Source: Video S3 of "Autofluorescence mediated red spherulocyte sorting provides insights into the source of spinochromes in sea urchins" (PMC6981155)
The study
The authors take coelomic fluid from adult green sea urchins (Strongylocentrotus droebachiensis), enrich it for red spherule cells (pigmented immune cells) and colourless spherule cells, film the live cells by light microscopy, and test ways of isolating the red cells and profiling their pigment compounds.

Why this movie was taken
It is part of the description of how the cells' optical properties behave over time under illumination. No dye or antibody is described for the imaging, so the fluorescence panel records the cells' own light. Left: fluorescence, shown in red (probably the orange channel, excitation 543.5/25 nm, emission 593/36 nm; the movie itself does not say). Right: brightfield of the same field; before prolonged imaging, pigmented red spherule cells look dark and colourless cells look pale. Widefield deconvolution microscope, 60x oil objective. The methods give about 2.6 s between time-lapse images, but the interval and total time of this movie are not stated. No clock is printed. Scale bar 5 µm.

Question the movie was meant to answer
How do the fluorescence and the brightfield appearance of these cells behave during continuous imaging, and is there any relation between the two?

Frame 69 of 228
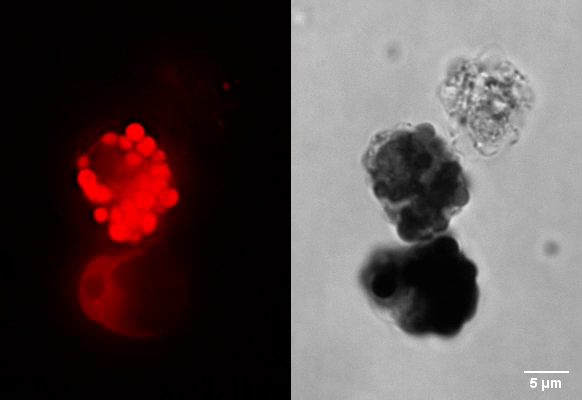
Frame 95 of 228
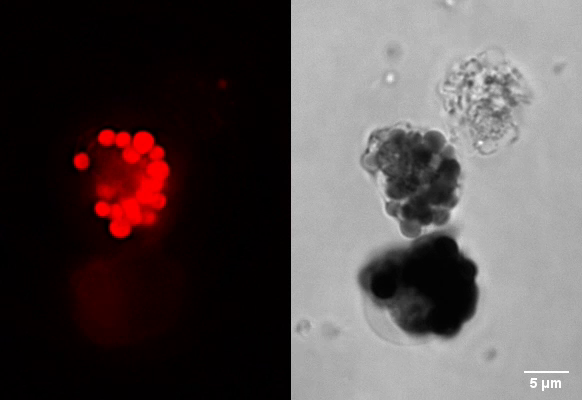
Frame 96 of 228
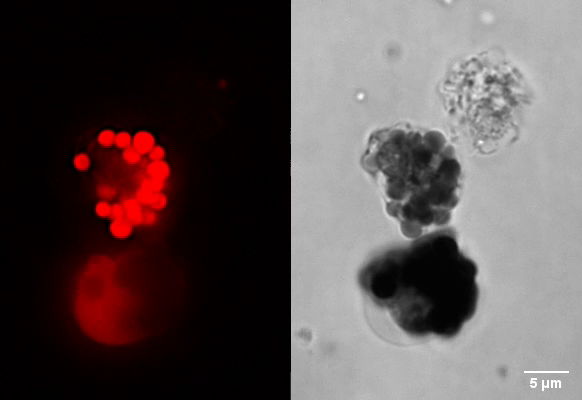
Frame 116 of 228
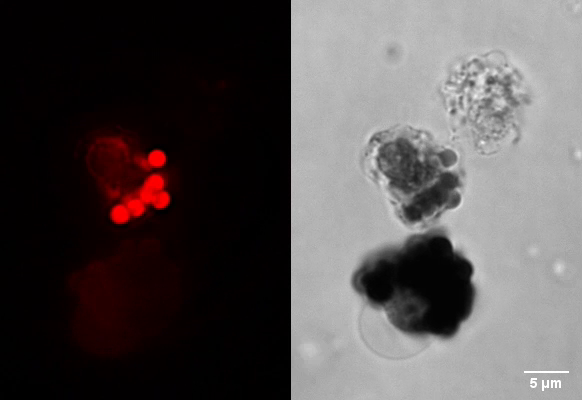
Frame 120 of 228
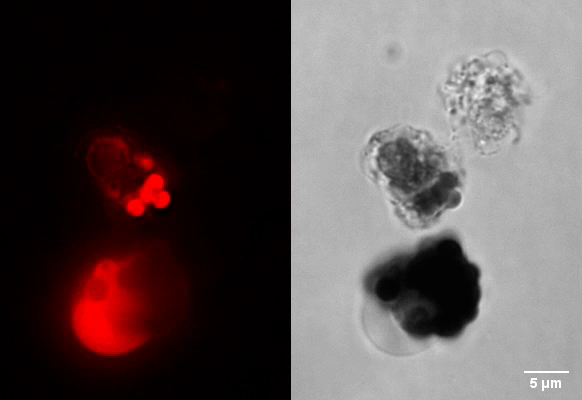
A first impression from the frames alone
Pigment pulses become larger and closer together, like a self-accelerating cascade. Seen in frames: abrupt rises come at about 69, 72, 96, 117, 120, 139-141, 147, 153, 157 and 164-167. The gap between pulse groups falls from over 20 frames to single digits, and peak height grows from 69 through 96, 117, 120 and 141 until saturation hides it. Inference: each emptied spherule may make the next more likely to fail, through photosensitised oxidants, iron or pH change in the shared cytoplasm, or osmotic strain. Independent failure at a steady rate would not shorten the gaps. A simpler alternative is that all spherules accumulate light dose and reach their thresholds in a bunch. The background does not mention pulsing.

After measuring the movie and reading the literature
Pigment granule bursts bunch; cascade not demonstrated
Under the microscope lamp, one of three filmed sea urchin red immune cells spilled pigment into its own interior in about twenty abrupt bursts that became frequent and then tailed off, and their timing cannot tell granules independently reaching a light-damage limit from each burst triggering the next.

No test available here can decide the cause of these pulses: that needs many cells and a pause in the light. What can be decided is whether they are real and whether they keep accelerating.

They are real in one of three cells. The lowest red spherule cell brightens within a frame at 69, 72, 96, 117, 120 and 139-141, with smaller clipped rises later. Background is flat, and from 117 the transmitted-light image darkens in the blister at the same moments, to within about a frame. At 147 a dark granule vanishes as the blister gains pigment. Pigment is spilling into the interior of a cell that still holds it. That each of the twenty events is one granule is inferred; only one was matched by eye.

The reader's shrinking gaps hold for the frames chosen (rho -0.86) but not beyond. Brightfield, which does not clip, shows further bursts up to 199. Counts per 20 frames climb to six, then three, then none; over all gaps there is no trend (rho -0.06). The last silence is only suggestive (chance 0.03-0.09). Peaks grow, but the first eight steps show no trend in size and vary widely (CV 47%), while the last twelve are even (CV 19%).

Independent granules with scattered light-damage limits describe the timing well (AIC 123.6-124.5), far better than a constant rate (137.0). A cascade that runs out of granules does almost as well (126.1), and simulations show that twenty events cannot separate the two. Counting short gaps does not help, because coupled bursts would often give the same count. I lean to light-damage limits for weaker, indirect reasons: dark material remains when the bursts stop, the one timed cell in Video S2 has irregular gaps, and the middle cell shows no late rush. The upper cell shows no clear steps, so stepwise release should not be generalised.

The authors report that sacs and pigment vanish under imaging and that unlit cells keep their colour. Neither their text nor Fig. 1, Fig. 2 or Fig. S1 shows step timing or size. Light-ruptured, dye-loaded lysosomes are the closest known process that I opened. What is left as new is small: a timed, stepwise spill of natural pigment inside one cell.

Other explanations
1. Self-accelerating cascade that ends as available spherules run out. For: AIC 126.1, not separable from thresholds; gaps shrink 69-167. Against: fit implies a pool of about 20.4, nearly emptied by 199, while thresholded dark area is still 4,714 px at 216 v 6,146 at 60 (dark area is not a spherule count, and some may be shaded or different); S2 gaps do not shrink and the middle cell shows no late rush, though the middle cell may have lost its enclosed cytoplasm, so it tests little. Singlet oxygen range below 20 nm weakens one messenger only. Probability 0.22.
2. Cascade without depletion: AIC 135.5 or 133.4 and gaps not shrinking after 167. Probability 0.03.
3. Osmotic or mechanical strain from the swelling blister: blister and event rate rise together to about 147; untested as a cause. Probability 0.07.
4. Constant-rate independent failure: AIC 137.0 from frame 1, though uniform timing after 69 is not rejected (p 0.11). Probability 0.04.
5. Regulated degranulation to the outside: pigment fills the enclosed blister instead. Probability 0.02.
6. Exposure, focus, splice or scaling: local, flat background, two channels agree. Probability 0.02.

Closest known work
Nearest on the cells: PMC6981155 (source; opened): light-linked disappearance of sacs and pigment. Left as new: release into the enclosed cell in abrupt steps, with event times and sizes, in one cell.
Nearest on the process: PMC10459729 (opened in passages): blue light photo-oxidises acridine-orange-loaded lysosomes, which leak dye over 40-120 s. Same: dye-loaded organelles fail under imaging light. Differs: added dye, mammalian cells, no timing of single organelles in the passages read.
PMC7793540 (opened in passages): review of light-induced endosome rupture; singlet oxygen damage is local (<20 nm). Differs: synthetic sensitisers.
PMC9471872 (opened in passages): coelomocyte counts; no light-driven release in the passages read.
PMC13252647 (abstract only): light-triggered endosomal escape with dequenching.
PMC6757146 (Coates et al., echinochrome release): not in the open collection, unchecked.

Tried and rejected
My earlier claim that timing favours thresholds over a cascade: withdrawn after fitting a finite-pool cascade and simulating both. My earlier use of short gaps against coupling: withdrawn, no power. 'Near-fixed packet' for all bursts: narrowed to 12 of 20, as the 8 early steps have CV 47%, partly because blister geometry and decay differ. Halo intensity and whole-cell absorbance as proxies: unreliable. First brightfield ROI sat at the blister edge; four ROIs used instead, of which some disagree at 117, 121 and 139 as the cell moves. Late clustering in 69-167 (p 0.03) becomes p 0.44 when run to 216, but p 0.03 when counted from frame 1 to 216; so bunching depends on the window. Null patches: fluorescence 2 false jumps in a window that includes the frame-50 flash; brightfield 1 in two of four patches.

